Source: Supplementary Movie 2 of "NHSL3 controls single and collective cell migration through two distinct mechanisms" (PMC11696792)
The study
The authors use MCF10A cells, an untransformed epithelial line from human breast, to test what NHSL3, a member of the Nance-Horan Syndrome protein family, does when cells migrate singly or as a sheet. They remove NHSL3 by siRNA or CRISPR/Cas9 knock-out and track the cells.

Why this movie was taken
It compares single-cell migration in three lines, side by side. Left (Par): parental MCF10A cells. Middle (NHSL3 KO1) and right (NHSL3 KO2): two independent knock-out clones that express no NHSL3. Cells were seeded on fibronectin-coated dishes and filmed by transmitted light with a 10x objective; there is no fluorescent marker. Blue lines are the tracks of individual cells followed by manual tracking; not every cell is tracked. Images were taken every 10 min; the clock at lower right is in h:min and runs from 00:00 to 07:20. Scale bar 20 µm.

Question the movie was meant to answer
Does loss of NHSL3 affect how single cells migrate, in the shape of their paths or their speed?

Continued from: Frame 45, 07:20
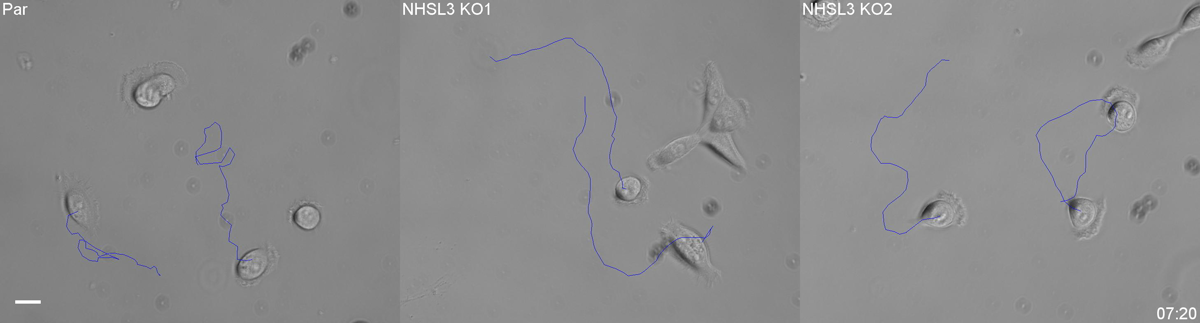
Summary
Each MCF10A cell crawls on fibronectin by holding protrusion at one edge while its rear contracts and releases; Rac1-WAVE-Arp2/3 and myosin II are the probable drivers. All three lines polarized and moved within the first hour. The upper parental cell then repeatedly changed ends, closing a loop by 03:00 and reversing again by 03:20. The lower one kept its heading until about 04:20, retraced its path from 04:40, and reversed again by 06:00. Knock-out cells mostly redirected along curves as their ruffled crescents slid to new sides. The larger KO1 cell ran nearly straight until about 03:50, then turned; the right-hand KO2 cell made a U-turn by 04:40 and closed a loop by 06:50. Fronts could still fail without NHSL3: the left KO2 cell became a two-ended spindle at 06:40, and the larger KO1 cell reversed by 07:20. An untracked KO2 cell rounded by 03:20 and divided by 03:50; its daughters respread side by side, then crawled apart on a thin strand from about 06:20.

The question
The movie answers partly. Path shape differs: the 03:00, 04:40 and 05:40 frames show doubled-back parental paths beside smooth knock-out curves. Headings measured 30 minutes apart correlate at about 0.4 in both parental cells and 0.6–0.9 in all four knock-out cells, so loss of NHSL3 probably makes direction more persistent; after 90 minutes the KO2 cells no longer differ. Both independent clones agree, which argues against a clonal quirk, and in the companion siRNA movie control cells double back while NHSL3-depleted cells follow smooth paths. By 07:20 three of four knock-out cells are about 115–150 µm from their starts, against 85–95 µm for parental cells; the KO2 loop, ending only about 20 µm away, shows that a smooth path need not give large displacement. Speed shows no clear difference: the tracks average about 28–36 µm/h in parental cells and 30–37 µm/h in knock-outs. Two tracked cells per line cannot settle either point, and without rescue this movie cannot prove that NHSL3 loss is the cause.

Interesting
First, knock-out fronts often rotate around the cell, whereas parental fronts more often switch ends. NHSL3 may help dismantle or restrict an active front, as its relative NHSL1 does: losing NHSL1 raises persistence in MCF10A cells (PMC10272187), and raises both persistence and speed in B16-F1 cells (PMC8478917). I am moderately sure of the contrast, but not the mechanism. Imaging a Rac1 sensor and tagged WAVE in many parental, knock-out and NHSL3-rescued cells would test it.

Second, contact has several outcomes and does not sort by genotype. Two parental cells parted between 04:40 and 05:00, but another parental pair stayed together, drew into one round outline by 04:50, showed a tall body on a spread one at 06:20–06:50, and reopened into two lobes by 07:20. The KO1 cluster also stayed joined, while the KO2 pair were sisters, probably held by a cytokinetic bridge. The parental pair may show one cell climbing onto another or a partial, reversible enclosure; I have low confidence in either. Membrane labels with confocal sections would decide, and controlled collisions would test whether NHSL3 affects contact.

Third, cells of both genotypes stretch, then shorten as the tail releases, as in the left KO2 cell at 04:10–04:20 and 06:50–07:00. Rear adhesion may therefore limit speed and hide a genotype effect. I am fairly sure of the behaviour, less of its cause; varying fibronectin density, mild myosin II inhibition and traction microscopy would test it.

